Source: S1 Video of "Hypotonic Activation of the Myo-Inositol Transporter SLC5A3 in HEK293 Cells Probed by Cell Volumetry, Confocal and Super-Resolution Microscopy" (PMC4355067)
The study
The authors expose human HEK293 cells to solutions of different osmolality, containing either sucrose or myo-inositol as the main solute. They follow cell volume by video microscopy and study the membrane's permeability to myo-inositol and the possible role of the transporter SLC5A3.

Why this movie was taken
It illustrates the basic cell volumetry experiment with a strongly hypotonic sucrose solution. Detached cells settled and adhered to the floor of a flow chamber (poly-d-lysine coated glass). They start in isotonic growth medium (about 300 mOsm, labelled in the frame) and are perfused with 100-mOsm sucrose solution at time zero. Single panel, transmitted light, 20x objective; there is no fluorescent marker, and background colour is not described as a readout. The methods give one picture every 10 s; whether the clip keeps this interval is not stated. Printed clock: 0 min in the first frame, 25 min in the last. No scale bar is visible in the supplied frames; the paper gives a mean isotonic cell radius of 7.9 µm.

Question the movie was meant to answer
Does the size of the cells change after the switch to 100-mOsm sucrose, and if so, how and when?

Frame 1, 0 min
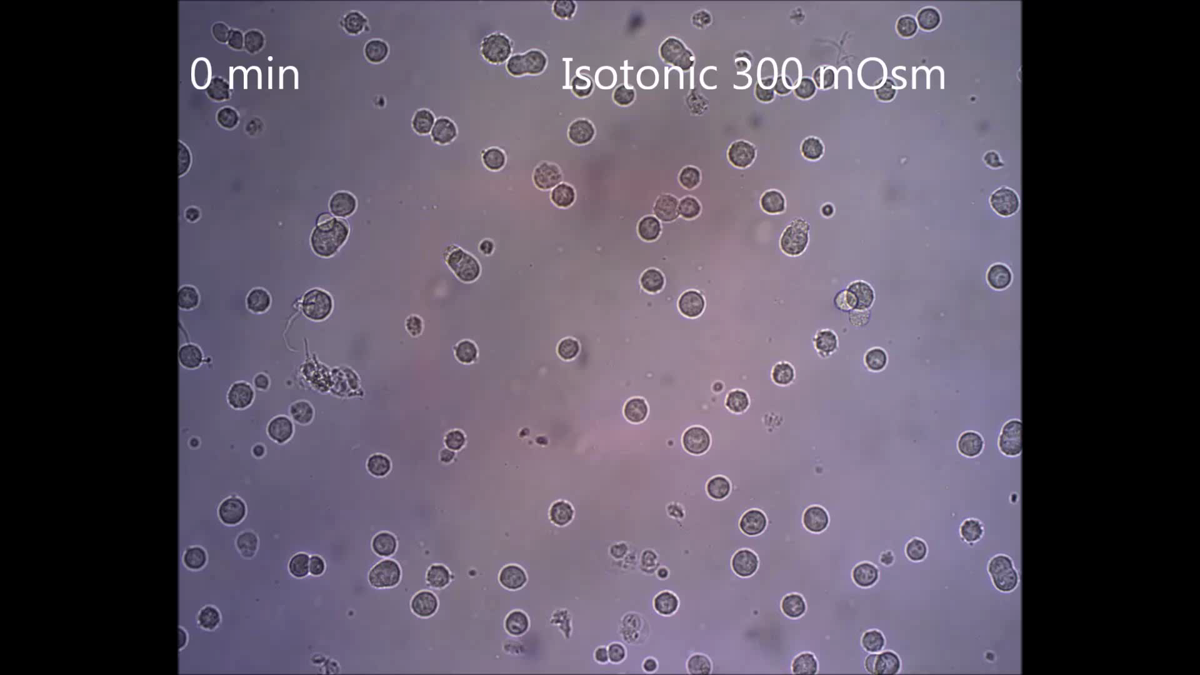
These HEK293 cells have been detached from their neighbours and have settled on poly-d-lysine, so most have rounded into near-spheres and their radius can stand in for volume. Water crosses the plasma membrane readily, whereas sucrose is generally almost impermeant, so volume depends on the balance between trapped intracellular solutes (K⁺, Cl⁻, organic osmolytes, macromolecules) and the solution outside. Cutting external osmolality threefold should draw water in. The experiment asks how far the cells swell and whether they then recover. In many mammalian cells, swelling opens volume-regulated anion channels, and loss of KCl and small organic osmolytes, with water following, brings volume back down. Myo-inositol is one such osmolyte, and the study tests whether it can cross this membrane and whether SLC5A3 contributes.

At time zero the cells are still at their isotonic baseline. Most have crisp, dark outlines and dense, textured interiors, consistent with intact membranes. Several have knobbly or ruffled edges, probably folds and microvilli that hold spare membrane for expansion, although some protrusions may be blebs left by detachment. Paired cells may be adhering neighbours or unfinished divisions. A few pale, grainy bodies are probably damaged or dead cells, which would make poor osmometers.

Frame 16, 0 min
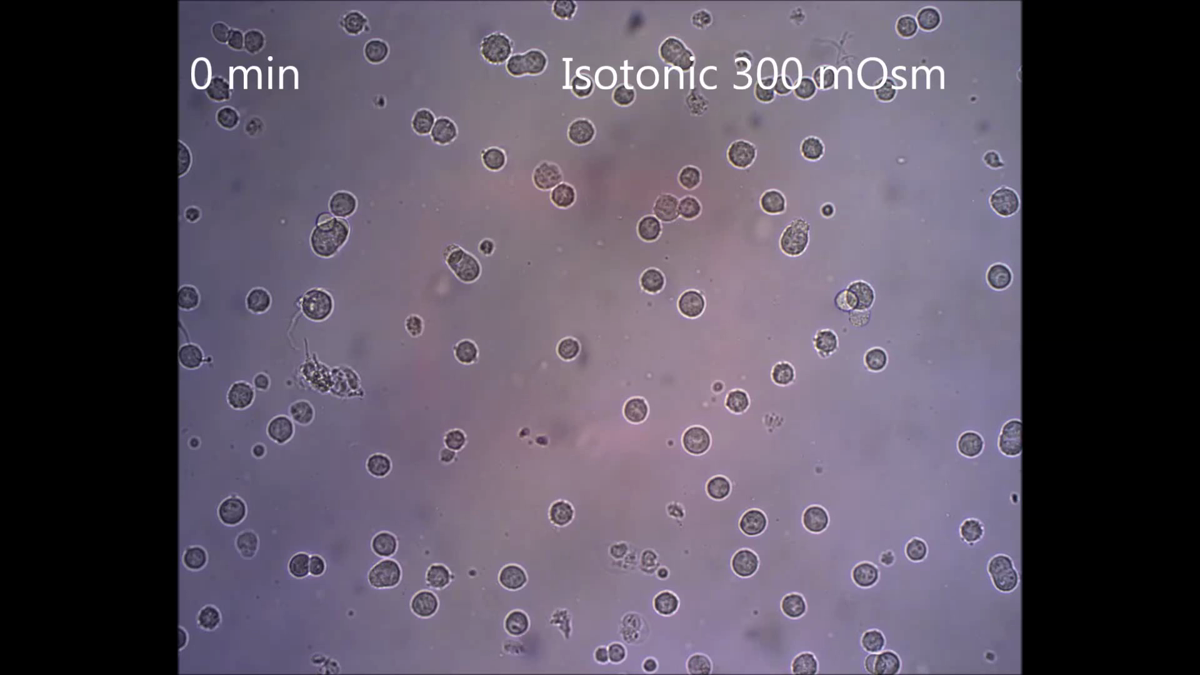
The HEK293 cells hold their isotonic volume over this interval of about 50 s, with no measurable swelling or shrinkage: radii stay within about 0.1%. Each cell keeps its place, and the clock and label still read 0 min and 300 mOsm, so the hypotonic solution has probably not reached them yet. A steady volume means that net water flow across the membrane is close to zero. In living cells this is an active balance: the Na⁺/K⁺-ATPase keeps pumping out the Na⁺ that leaks in, offsetting the osmotic pull of trapped macromolecules.

The cells' fixed positions fit firm attachment to the poly-d-lysine, so later changes in outline can be followed cell by cell. The knobbly cells also keep their surface projections, which fits stable folds better than active blebs, although slow blebs could persist this long. This stable baseline makes slow drift an unlikely explanation for any swelling that follows.

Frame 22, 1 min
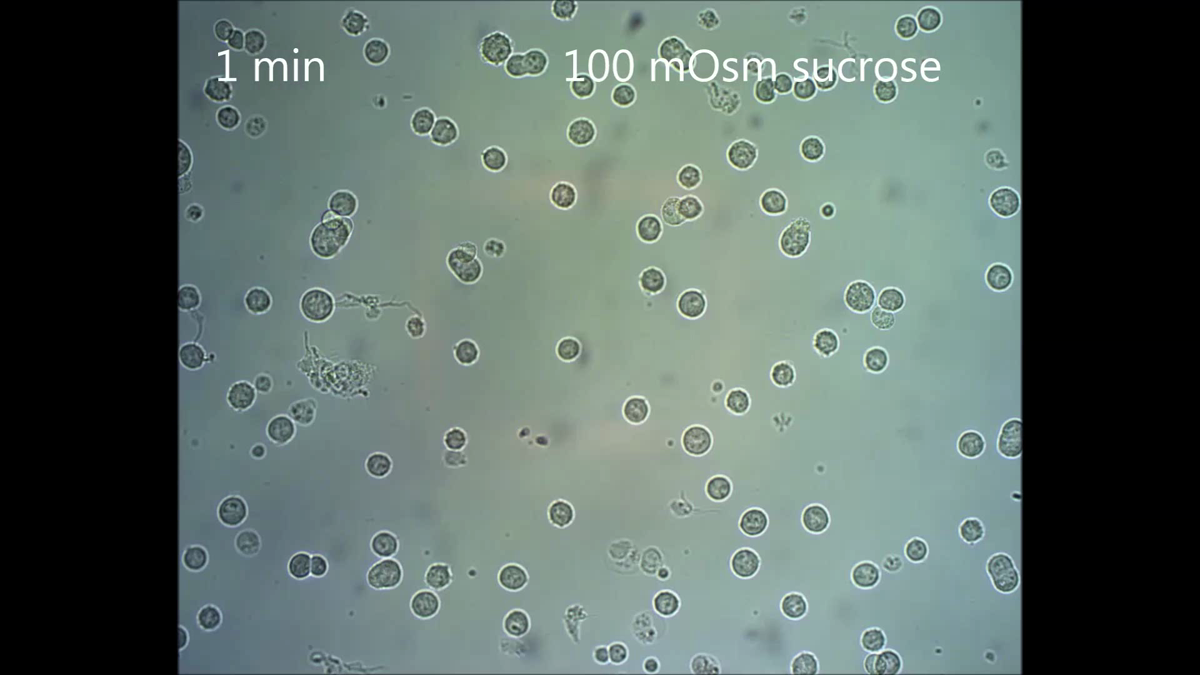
The HEK293 cells have just begun to swell: the median radius is already about 3% above isotonic, roughly 10% in volume, and nearly every intact cell has widened. The label has changed to 100-mOsm sucrose only within the last pictures, so water enters within seconds to tens of seconds of the new solution reaching the cells. Because volume scales with radius cubed, this gain is hard to see by eye, and most cells keep their dark outline, dense interior and surface projections. The medium in the chamber is probably still being replaced, so the osmotic gradient is still growing.

Flow has begun, because strands trailing from cells and debris now stream in one direction and a few loosely held cells have shifted or gone. Beside the large cell of one cluster, a bright body that had overlapped it settles alongside and becomes an ordinary dark, sharp-edged cell, so brightness in such bodies can simply mean that they sit above the focal plane. The earlier inference of firm attachment therefore holds for most cells, not all.

Some pale, grainy bodies look fainter, and a debris clump has loosened and spread. This supports the view that they are damaged: leaky membranes cannot hold solutes. Flow alone could spread the clump, although chromatin released from dead cells might also expand as salt is diluted.

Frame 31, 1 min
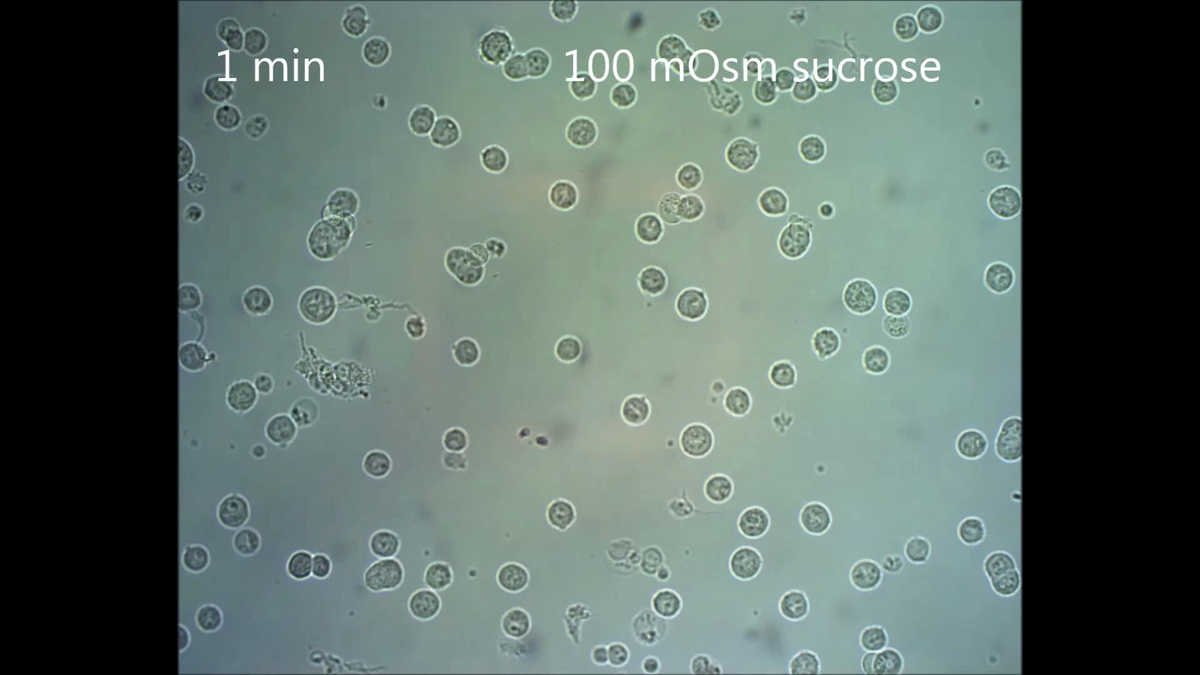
The HEK293 cells are taking up water fast: their radius now averages about 13% above isotonic, a volume gain of about 45%, most of it gained in the last 30 s. Every cell measured has widened, and interiors are paler as their contents dilute. Such speed fits water crossing the membrane readily while most solute stays trapped. Several knobbly cells have become smoother, some keeping one or two projections, so incoming water is probably unfolding spare membrane and supplying area without stretching the bilayer much. This supports the folds and microvilli reading over detachment blebs.

Damaged-looking bodies respond more dramatically. One has ballooned into a pale, thin-walled sphere with its dark contents gathered to one side, and a granular cap on a larger cell has rounded into a clear bubble. This corrects my blanket view that such bodies cannot hold solutes: at least some membranes remain osmotic barriers, probably with weakened attachment to the cortical cytoskeleton. One cell that was dark and sharp-edged at 1 min has turned pale and lost part of its bright margin, perhaps the start of membrane failure. There is no sign of volume recovery yet.

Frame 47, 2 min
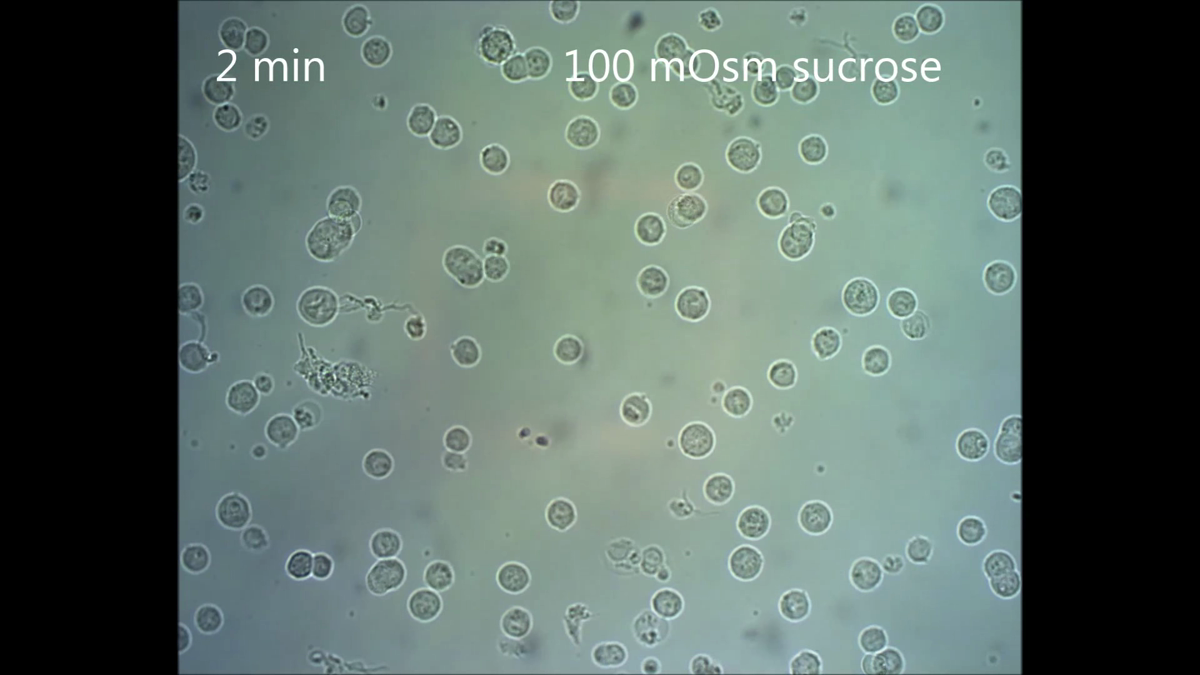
The intact HEK293 cells keep swelling, though more slowly than in the first minute: the median radius rises from about 13% to 20% above isotonic, and volume from about 1.45 to 1.7 times. Interiors become paler as their contents are diluted. Some formerly ruffled cells now have nearly circular outlines, while others remain knobbly, so cells probably differ in how much folded membrane they have used. The slowing may mean that the chamber solution is nearly exchanged and the gradient is running down; if anion channels have opened, solute loss does not yet outweigh water entry.

The loosely held bodies also change. One grainy body slides over its dark neighbour, so that their outlines overlap, and another moves off the oval cell it had overlapped and loses its distinct granules, perhaps as its contents dilute. A small two-lobed pair loses much of its waist: the gap between its lobes narrows step by step until only a faint line divides them. Swelling may be reopening a constricted, incompletely divided cell, although two cells pressed together would look similar. One cell in a row has gone, so adhesion is still failing in places.

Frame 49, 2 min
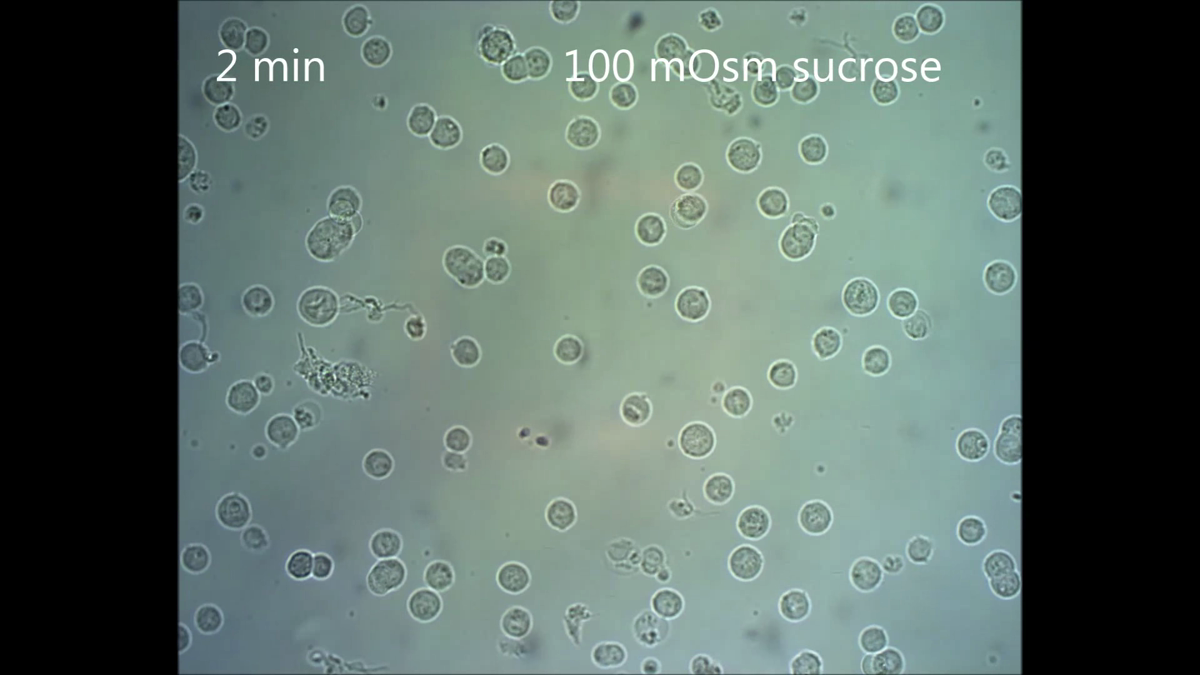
The intact HEK293 cells are still swelling, but only by about half a percent in radius over this short interval, and cells that still carry a knob or point keep it. Net water entry has slowed sharply. The cells now hold about 1.75 times their isotonic volume, at a radius about 21% above isotonic, which is well short of the roughly 30–40% radius gain that a near-ideal osmometer would approach after threefold dilution. The shortfall could mean that the chamber is still exchanging, or that solute is already leaving; size alone cannot separate these while the clock reads 2 min.

The damaged-looking bodies still rearrange. The grainy, thin-walled body lies further over its dark neighbour, so the nearly concentric outlines come from two overlapping bodies. Another body, attached to an intact cell, keeps a thin rim standing off its contents; fluid has probably separated weakly anchored membrane from the cytoskeleton, although rolling could contribute.

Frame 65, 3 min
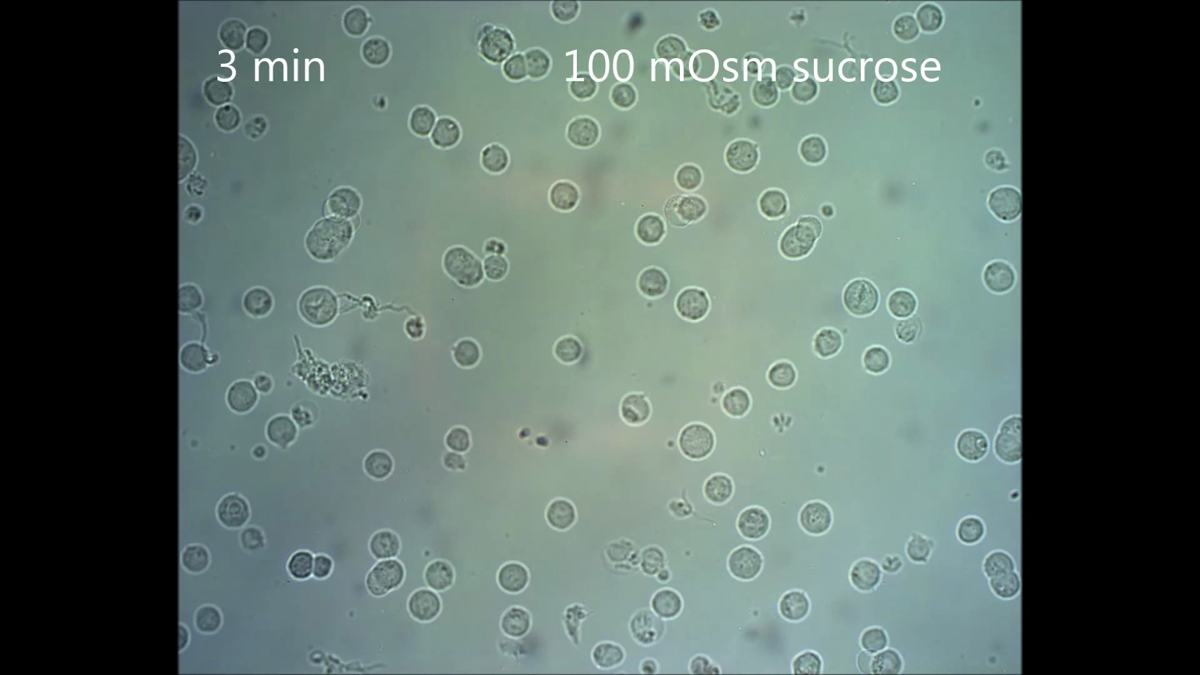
The intact HEK293 cells reach their largest volume in this interval: the median radius levels off about 22% above isotonic, roughly 1.8 times the starting volume, close to 2 min after the sucrose arrived. Water entry no longer exceeds loss in most cells, although some still widen while others have begun to narrow. An osmometer with a non-osmotic fraction near 0.3, as measured in COS-7 cells (PMC3161049), would reach about 2.4 times. Stopping short of that suggests solute loss is already offsetting water entry; in HEK293 cells swelling-activated chloride currents can start within a minute (PMC7736618). Slow chamber exchange could still contribute.

One cell that looked intact at the start breaks into a ragged, knobbly outline, so its membrane has probably failed. The body with the stand-off rim shifts back abruptly in the same 10 s step as several other loosely held bodies, so a change in flow explains the jump; its core looks smaller, but the rim remains, so rupture is not established. The pale ballooned sphere fades. The granular cap on a large cell merges into a single clear bubble, and the thin-walled body slides partly off its dark neighbour.

The two-lobed pair has become one smooth oval that keeps the area of both lobes, which favours a reopened furrow over one body hiding behind the other.

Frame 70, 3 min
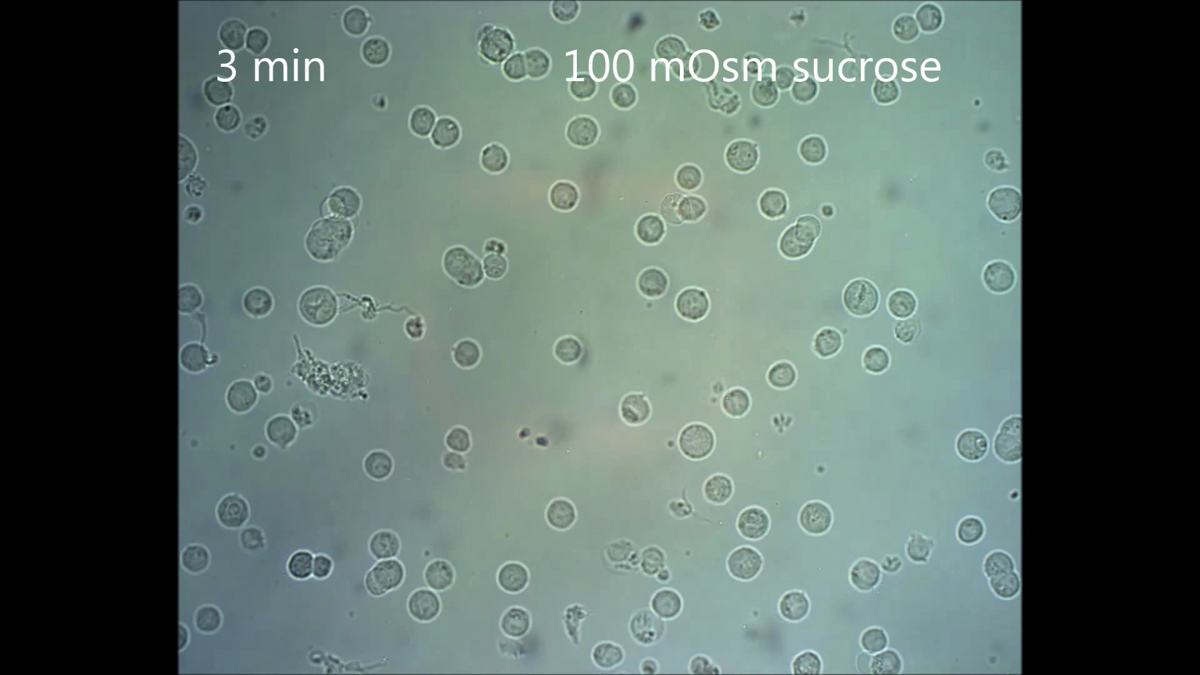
The intact HEK293 cells sit at the top of their swelling, with no resolvable change in median radius over this short interval and no smoothing of the remaining knobs and points. At about 1.8 times isotonic volume, net water flow is close to zero. A constant size at this moment cannot show whether solute loss is balancing water entry or whether the solution is still exchanging; a decrease in unchanged solution would be needed to show regulation.

The fragile bodies keep rearranging. The thin-walled body slides further off the dark cell it had overlapped, so the two outlines now cross only along one side; it probably is a separate damaged body rolling or shifting in the flow. The clear bubble on the oval cell already overlaps that cell's outline and does not move measurably.

One large, round cell keeps a dark central bar, probably a metaphase plate seen edge-on. If so, mitotic rounding, as well as water uptake, contributes to size differences between cells.

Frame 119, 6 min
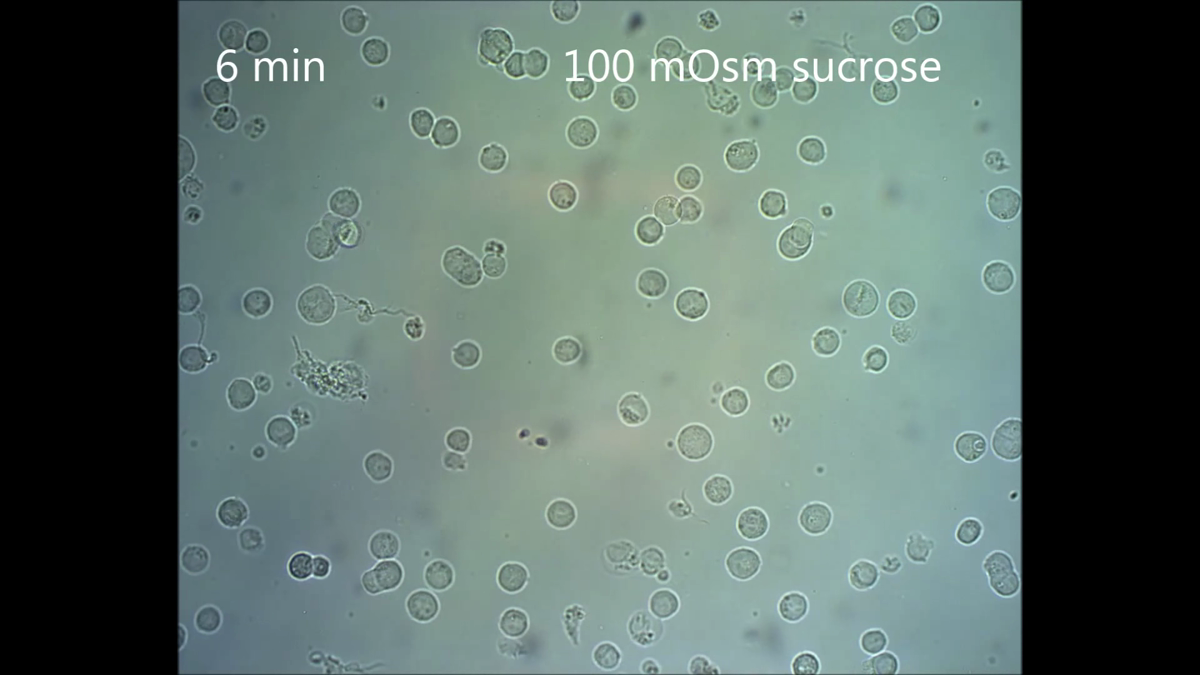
The intact HEK293 cells have begun to lose volume while the solution is still 100 mOsm: the median radius falls from about 21% to 19% above isotonic, and volume from about 1.8 to 1.7 times. About 70% of cells shrink measurably, so this is the onset of regulatory volume decrease rather than a plateau. Because the outside stays dilute and sucrose is nearly impermeant, solute must be leaving, probably KCl and small organic osmolytes, with water following. The response is uneven: a few cells are already within about 7% of their isotonic radius, with ruffled or knobbed edges, while two of the largest are still slightly widening. The knobs could mean spare membrane is folding again as water leaves.

The fragile bodies keep moving. The clear bubble lying over one cell travels onto the neighbouring pair, and it becomes a bright, compact mass with a thin rim standing off it. That favours a separate damaged body rolling in the flow, and part of its brightness could come from sitting above the focal plane. Two other thin envelopes fade around grainy remnants, perhaps after rupture.

The presumed metaphase plate is still a bar, with no sign of anaphase.

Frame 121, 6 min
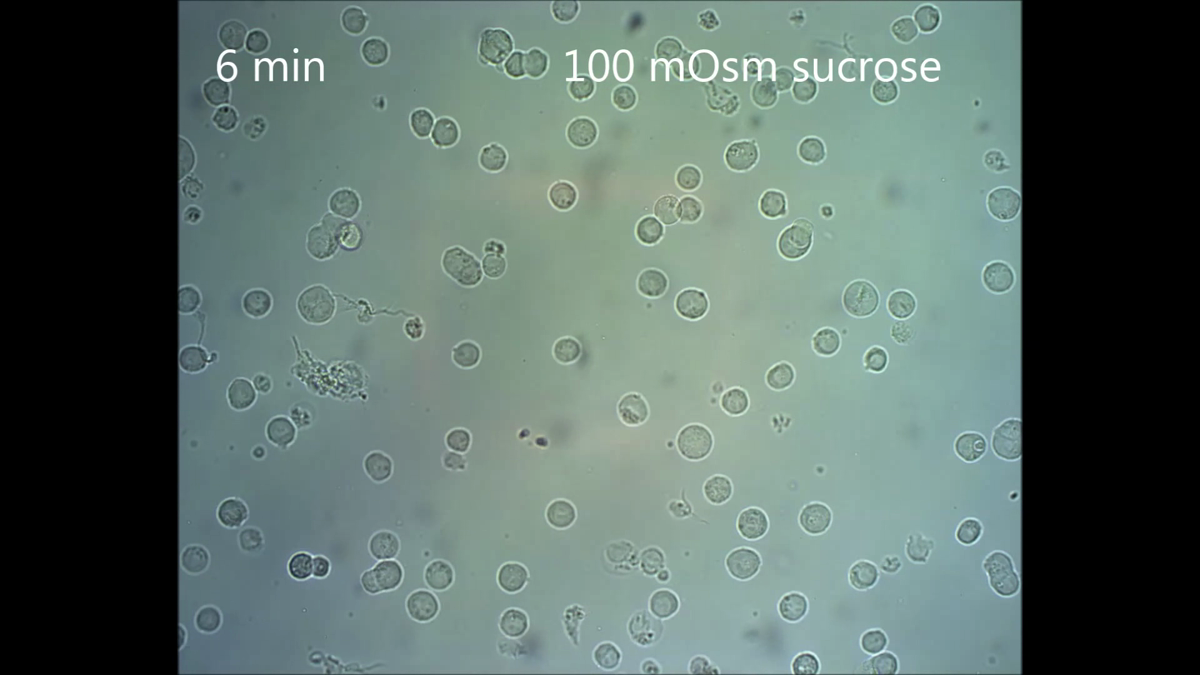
The intact HEK293 cells change too little to see over this short interval: the median radius falls by only about 0.2%, and the knobs and points seen earlier persist. At the pace set over the previous minutes, no more than this is expected in one picture interval, so the quiet view fits slow continuing volume loss as well as a pause. The cells still hold about 1.7 times their isotonic volume.

Sucrose perfusion also removes most external Na⁺ and Cl⁻ as it dilutes the medium. If swelling-activated anion channels are open, Cl⁻ would have a steep outward concentration gradient, with K⁺ able to leave alongside it. Such KCl loss could keep the cells below the osmometer limit and draw them down from their peak, though nothing here reports ion flux.

The damaged bodies are mostly quiet. The compact bright mass beside the cell pair shifts slightly and looks smoother, probably through rolling or a change of focus, while the grainy remnants keep their form. The presumed metaphase plate remains a single bar, so anaphase has not begun.

